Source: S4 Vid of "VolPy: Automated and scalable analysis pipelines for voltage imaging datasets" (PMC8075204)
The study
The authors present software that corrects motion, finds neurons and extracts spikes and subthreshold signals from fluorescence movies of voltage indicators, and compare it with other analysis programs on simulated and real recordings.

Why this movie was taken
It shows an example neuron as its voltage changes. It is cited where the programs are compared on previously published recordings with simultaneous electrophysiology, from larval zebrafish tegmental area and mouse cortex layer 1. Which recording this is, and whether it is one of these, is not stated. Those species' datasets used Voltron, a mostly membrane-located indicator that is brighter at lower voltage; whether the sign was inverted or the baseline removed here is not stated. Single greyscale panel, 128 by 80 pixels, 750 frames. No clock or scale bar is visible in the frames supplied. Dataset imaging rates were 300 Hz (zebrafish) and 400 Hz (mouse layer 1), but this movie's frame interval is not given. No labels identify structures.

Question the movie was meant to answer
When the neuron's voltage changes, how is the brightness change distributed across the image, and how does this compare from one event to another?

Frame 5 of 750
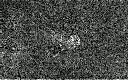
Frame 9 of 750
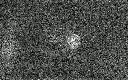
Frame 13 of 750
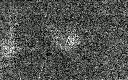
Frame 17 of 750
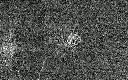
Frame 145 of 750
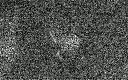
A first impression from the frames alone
Distal streaks reverse contrast, although the soma stays bright. Seen: the two streaks are bright and beaded at frames 65 and 214, but appear as thin dark lines on the same paths at frames 171 and 236, with part of the margin area also dark at frames 22 and 236. The soma stays brighter than its surroundings in all sampled frames. Inference: a local baseline has been removed, so an out-of-focus neurite prints as a dark copy of itself; this is not hyperpolarisation. A zero-mean subtraction would not leave the soma always bright. A low running-percentile baseline could, because noisy or fluctuating pixels sit above it on average. The soma's ordinary displayed level may then partly reflect its variability, not resting fluorescence or voltage.

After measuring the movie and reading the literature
Dark fibres come from focus and baseline subtraction
Two thin nerve fibres rhythmically lose their brightness, and at the deepest moments turn dark, because the picture moves in and out of focus after a low baseline was subtracted from every pixel, so this should not be read as a voltage change.

A neuron and its neighbours in this movie appear to light up in different parts at different moments. The first reader noticed two thin fibres that are sometimes bright and sometimes dark while the cell body stays bright, and suspected the display.

Some limits come first. There are no raw data, clock or electrode trace to test against. The fibres do not go dark on every cycle: at 46 troughs of the rhythm, streaks A and B fall below zero in 24 and 27, no more than empty lines do (19 and 24). The usual swing is from bright to absent. In the deepest phases, chosen by margin brightness alone, they are truly dark (-21±2 and -15±2 grey levels). They are bright at 45 of 45 and 43 of 45 peaks, and the cell body is never dark in 375 frames.

The pattern is optical. One rhythm of about eight distinct frames drives the margin blob and the streaks, with the collinear proximal neurite opposite. In three of three thin structures the dark phase is a dark core between brighter flanks; for streak A the flanks are bright in 38 of 40 dark frames. A fibre changing voltage should simply fade, whereas a blurred fibre minus its own sharp image looks like this. When the blob brightens, a ring round it dims. I infer a moving focal plane; its source is untested.

The baseline supplies the darkness. Displayed mean is about 2.2 times temporal standard deviation with almost no offset. A running low percentile reproduces this with reversing streaks and a bright cell body; mean subtraction and raw data do not. The fit is imperfect: pixel floors are not flat at the simulated 8th percentile, and frame averaging worsens the slope. Much of the variability is fast noise, so the bright cell body probably still reflects resting fluorescence indirectly.

The paper does not report this. Its caption says different portions brighten 'during voltage changes', and the text uses the movie to explain why other programs did poorly, mainly on two fish recordings. Yet S5 Fig places this cell, by aspect ratio and shape, as the mouse recording, where those programs did well. The focus trace explains an estimated 95% of structured variance across the field but only 41-48% within the cell body and its neurite. The movie is therefore contaminated evidence for uneven firing, not a disproof of it.

Focus artefacts in small structures are known (PMC7318612), and percentile-subtracted movies are standard in this software family (PMC6342523). The mechanism is ordinary; only its bearing on this movie is new.

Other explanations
Voltage oscillation or hyperpolarisation of the streaks (about 5%). For: rhythmic. Against: flanked cores in 3 of 3 structures, antiphase along one line, halo round an unconnected blob. Not tested against the electrode.
Sideways motion only (about 7%). For: edge strips show shifts, and the second component has a dipole-like soma. Against: roughly symmetric streak profiles; edge strips correlate with the first component at 0.16 and -0.23 only, with period 4.4 rather than 8.
Mean or zero-centred temporal filter (under 3%). Against: mean-SD line and simulation.
Spatial sharpening or no subtraction (under 5%). Against: an isolated hot pixel (mean 151, SD 86) lies near the same line.
Sign-inverted movie with a low baseline: not excluded; the simulation is the same. Noise ratio for blob bright over dim is 1.06±0.025, but the soma gives 1.05. The artefact reading would survive.

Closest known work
Nearest: PMC7318612 (opened by word search), z-motion artefacts in two-photon synaptic imaging. Same: small structures brighten or dim through focus while somata change little, and two regions changed oppositely during running. Different: calcium, two-photon, locomotion; no dark printed copies and no mean-SD display law. Left as new: only the application to this voltage movie and its caption.
PMC6342523 CaImAn (opened by word search): annotation movies with a running 20th percentile removed; does not, in passages read, discuss brightness following noise.
PMC7815594 (opened by word search): negative deviations treated as real inhibition, a contrast case.
PMC10280807 Voltron2 (opened by word search): rigid in-plane correction and moving-average baseline; no focus reversal in passages read.
PMC8901740 (abstract only): ratiometric voltage indicator against motion.

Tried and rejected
'Streaks reverse on every cycle': rejected, troughs no darker than controls in count.
'Most change in the neuron is focus': narrowed, 41-48% within soma and neurite.
Baseline percentile from pixel floors: defeated by clipping.
Sign from noise variance: inconclusive.
Sideways shifts as driver: weak correlation, different period.
S2 as a zero-mean control: it obeys the same law inverted.
Dark diagonal band at frames 747-749: separate, unidentified, unused.
Searches for a report of this reversal found none.

